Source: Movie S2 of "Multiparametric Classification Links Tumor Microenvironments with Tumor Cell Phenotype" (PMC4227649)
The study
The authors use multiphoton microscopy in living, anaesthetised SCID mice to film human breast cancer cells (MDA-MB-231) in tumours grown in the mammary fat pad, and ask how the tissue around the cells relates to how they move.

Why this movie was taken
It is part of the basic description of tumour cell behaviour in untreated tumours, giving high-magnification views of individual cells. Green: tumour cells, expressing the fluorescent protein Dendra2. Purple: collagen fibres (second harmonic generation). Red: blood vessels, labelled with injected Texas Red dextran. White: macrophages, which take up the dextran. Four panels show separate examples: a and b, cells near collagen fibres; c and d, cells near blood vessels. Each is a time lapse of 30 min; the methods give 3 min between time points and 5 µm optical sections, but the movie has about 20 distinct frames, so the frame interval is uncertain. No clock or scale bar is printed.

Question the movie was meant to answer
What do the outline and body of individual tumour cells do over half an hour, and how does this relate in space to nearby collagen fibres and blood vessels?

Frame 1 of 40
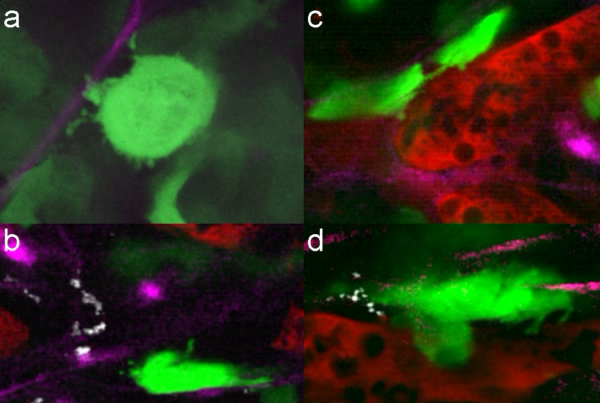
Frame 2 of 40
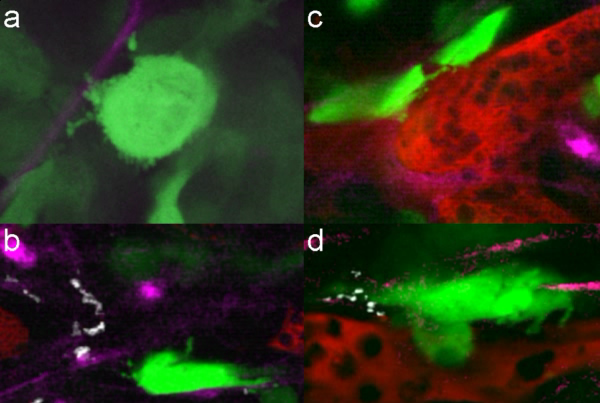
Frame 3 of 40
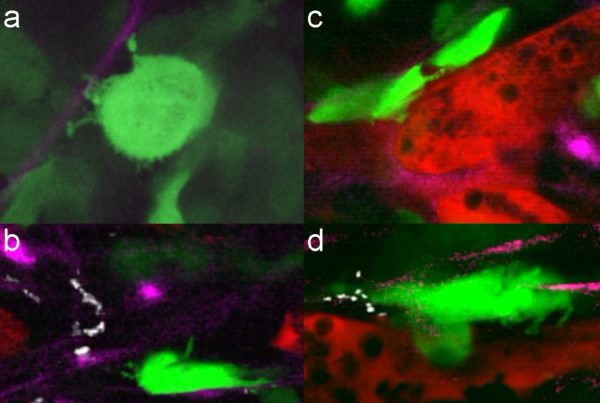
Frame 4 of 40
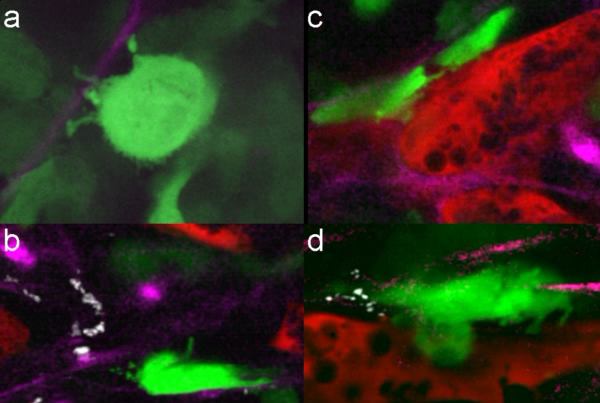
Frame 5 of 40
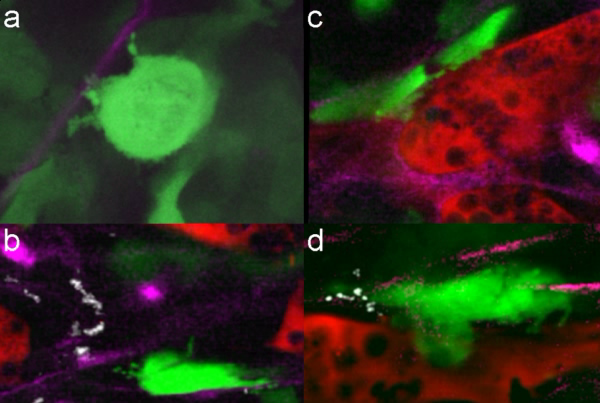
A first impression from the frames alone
Dendra2-positive lobe with a fixed dextran-poor patch, overlapping a perfused lumen. Seen: a rounded lobe from an elongated tumour cell overlaps the lumen signal at every time point. A patch near its tip lacks dextran but carries Dendra2, and it does not move while several blood cells nearby do. Known: a body that excludes plasma appears as a dark shape in dextran, and slow transendothelial passage or wall indentation has been described for tumour cells. Inference: the lobe may displace plasma by indenting or entering the vessel. A stationary blood cell of similar size sits beside it, so a second such cell under or over the lobe is equally possible, and the 5 µm section cannot separate these.

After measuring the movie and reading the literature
Shifting dark patch at a tumour-cell lobe
A rounded part of one tumour cell overlaps a blood vessel throughout the movie, but the dark spot at its tip is the size of a nearby blood cell and shifts sideways in steps, so it is more likely a blood cell resting against the tumour cell than the tumour cell pushing plasma aside.

What cannot be tested comes first: for this one cell there is no z-series, endothelial label or leukocyte label, so neither the identity of the dark patch nor whether the lobe lies over, under or inside the vessel can be settled.

In panel d an elongated MDA-MB-231-Dendra2 cell lies beside a vessel filled with Texas Red dextran. In 10 of 10 distinct frames a rounded green lobe overlaps the lumen and a dextran-poor patch lies near its tip. The file loops those ten frames four times, so later frames add nothing.

The patch is not fixed over the whole movie. Its centre shifts about 16 pixels leftward while the lobe outline and image registration stay still, and a lumen-scaled threshold gives the same positions. But the shift is stepwise: most falls between frames 4 and 5, and in frames 5-9 the patch is still. One cell moving, a change of focus, or replacement by another cell between time points would all fit that step. I therefore do not claim that it creeps.

Green signal falls more where the patch arrives (late/early 0.50) than where it leaves (0.80). The same masks moved across the lobe reach that difference at only 1 of 96 positions. This is not bleed-through, since green does not follow red in open lumen. Two measurements weaken it. In early frames green does not distinguish the early from the late position, and the patch is not a local minimum, since green is lower still to its left, toward the lobe edge.

A blood cell against the lobe remains the likeliest account. The patch matches a nearby dark cell in size, lacks a green rim on its outer side, and moves independently of the lobe outline. Against it, the patch stays almost wholly within that outline in every frame. An inclusion in the lobe is possible, and tumour cells with unlabelled holes occur in Movie S1. The lobe tip displacing plasma is possible too: a broad shadow follows the tip in frames 1-4, though elsewhere plasma over the lobe is only modestly reduced.

The authors' legend already states that some protrusions in panels c and d enter the vessel. The passages found do not mention the patch, and Figures 1, 3, 4, 5 and 6 do not show this cell. No repeat was seen in 3 of 3 other movies, two of which are poorly suited to show one. Protrusions toward vessels and luminal leukocyte crawling are known. What is left is a single unidentified dark body beside a single lobe.

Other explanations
1. Dendra2-poor inclusion, vacuole, nucleus or engulfed cell in the lobe, about 18%. For: within the lobe outline in 10 of 10 frames; a rounded unlabelled hole exists in a tumour cell of Movie S1b. Against: no outer green rim, size match to a blood cell, sideways shift.
2. Lobe tip displacing plasma by indenting or entering the lumen (first reader's lead), about 15%. For: broad red shadow along the tip in frames 1-4; the legend says some protrusions in panels c and d enter the vessel; early frames do not show a green dip specific to the patch. Against: the patch shifts while the outline is still, and the brighter green part of the lobe still shows red. It may coexist with a blood cell.
3. Apparent shift from axial focus change, with a tilted or different structure coming into section, or display effects, about 7%. For: the step between frames 4 and 5; global green fall and red rise. Against: lateral registration 0.4 px or less and the neighbour's stable position; bleed-through is absent.

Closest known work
Nearest: PMC4227649 (source, opened), same movie; legend reports protrusion into the vessel; the patch is not mentioned.
PMC8674234 (passages read): in vivo invadopodial protrusions of mammary tumour cells toward a vessel with a 3D reconstruction, which is lacking here; no blood cell at the protrusion in those passages.
PMC5129016 (passages read): macrophage-associated transendothelial migration; no luminal leukocyte in those passages.
PMC4007766 (passages read): neutrophils crawl on the luminal wall at about 10 µm/min in inflamed venules; here an unlabelled body, a much smaller net shift, and crawling not shown.
PMC4560669 could not be opened.
Left as new: at most one dark body in contact with one lobe, unidentified.

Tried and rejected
Lobe withdrawal as cause of falling green and rising red: not specific, since the cell's arms (92 to 62) and the lumen (35 to 59, 48 to 68) change too. Bleed-through: rejected. Lateral drift: 0.4 px or less. My earlier wording 'creeping': withdrawn, because the shift is stepwise. First trackers for patch and reference cell merged with neighbours and were replaced; the reference cell still merged in frame 4. Row minima in green were inconclusive, and the patch is not a local green minimum. A second green-dim spot in frames 4-10 has no clear red counterpart. No scale is given for panel d, so no µm speed is claimed.

